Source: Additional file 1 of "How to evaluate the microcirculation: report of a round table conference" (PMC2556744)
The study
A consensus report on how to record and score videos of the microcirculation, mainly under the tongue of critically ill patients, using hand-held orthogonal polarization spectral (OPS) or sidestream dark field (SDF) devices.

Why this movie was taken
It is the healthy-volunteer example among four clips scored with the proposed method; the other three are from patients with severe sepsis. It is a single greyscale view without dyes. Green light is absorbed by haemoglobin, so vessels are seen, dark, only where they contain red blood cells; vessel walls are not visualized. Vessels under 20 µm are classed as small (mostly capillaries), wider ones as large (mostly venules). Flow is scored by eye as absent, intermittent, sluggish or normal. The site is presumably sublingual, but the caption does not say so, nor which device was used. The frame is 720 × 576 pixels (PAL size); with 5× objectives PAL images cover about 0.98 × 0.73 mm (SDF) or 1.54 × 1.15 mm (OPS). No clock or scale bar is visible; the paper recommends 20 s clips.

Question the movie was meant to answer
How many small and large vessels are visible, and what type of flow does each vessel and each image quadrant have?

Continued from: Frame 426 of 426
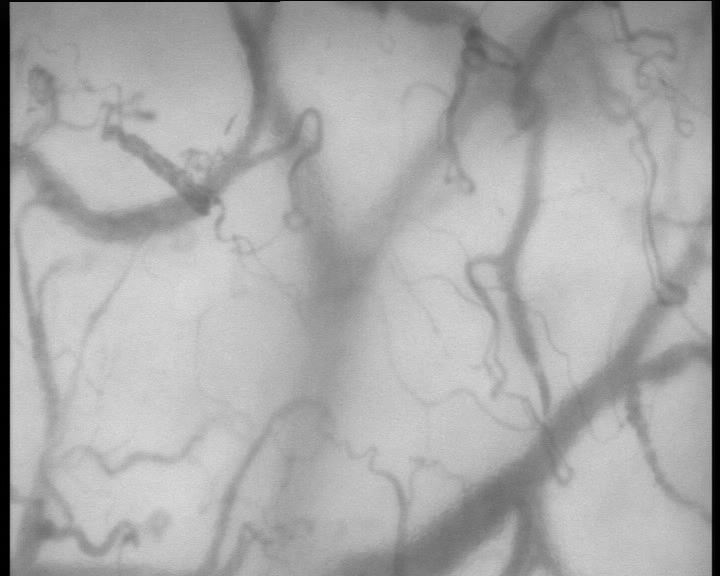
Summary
Red cells from arterioles pass through capillaries, where oxygen is exchanged, into collecting venules. Only haemoglobin marks the vessels, so pale gaps mean plasma, white cells or locally missing red cells. Over about 17 s (assuming 25 frames/s), cells moved through nearly every vessel that could be traced, and none stayed empty.

The right-hand vertical vessel starts at its taper beside the lower venule and carries cells away from that venule. About 70 short gaps left the taper (four per second), each clearing it within about 0.16 s. Cells ran at roughly 0.6–0.8 mm/s near the taper and 0.3–0.4 mm/s where the vessel is wider (SDF-sized field; about 1.6 times more for OPS). The looped side branch and the thin capillary beside it also flow into this vessel. The straight vessel drains into the upper-left venule, while the slender branch below it flows away, joining the left-edge vessel. In vessels running in different directions, speed rose and fell together by about 20%, 1.1 times per second, probably the heartbeat, and averaged about 20% higher in the second half. No lasting change in calibre was evident.

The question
Largely answered for flow type, less so for counts. Moving cells are traced in small vessels of all four quadrants; in the upper right, the hairpin capillary near the top edge and the long cross capillary both show them. None shows absent flow or flow interrupted for half the time, so normal flow in each quadrant is the best reading, although the border with sluggish flow is judged by eye. In contrast, a severe-sepsis clip from this paper contains vessels whose red-cell pattern stays fixed for seconds. Healthy volunteers in other work had a flow index of 3.0 and all vessels perfused (PMC4798283). The upper-left and lower-right venules also move; the deep Y trunk is unresolved.

I estimate 20–30 small and 6–8 large vessels, approximately. The count depends on scale: the straight vessel and the wide part of the vertical vessel are about 22 µm across if SDF-sized and 34 µm if OPS-sized, but medium vessels change class between the two. Loops overlap, and focus and field shift.

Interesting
1. Every gap traced at the taper travels, so narrowing at a fixed spot is unlikely (high confidence). Whether gaps are plasma or white cells is open. White cells can leave clear spaces with red cells packed behind (PMC5871877), a pattern seen in the arching capillary (frames 292–297) and the slender branch (196–204). Labelling white cells in an animal model would tell.

2. The straight vessel alternates between dense, mottled and pale-cored columns. A gap in the arching capillary reaches it just as its core turns pale (frames 297–298), and in the forked vessel two streams stay side by side (331). Incomplete mixing of feeders with different red-cell content is favoured (moderate confidence); small aggregates are not excluded. Changing plasma fibrinogen in an animal model would separate these.

3. The slender branch carries cells away from the upper-left venule although several other vessels converge on that venule. It probably passes beneath it. Direction is well supported, anatomy is not; focusing through the crossing would test it.

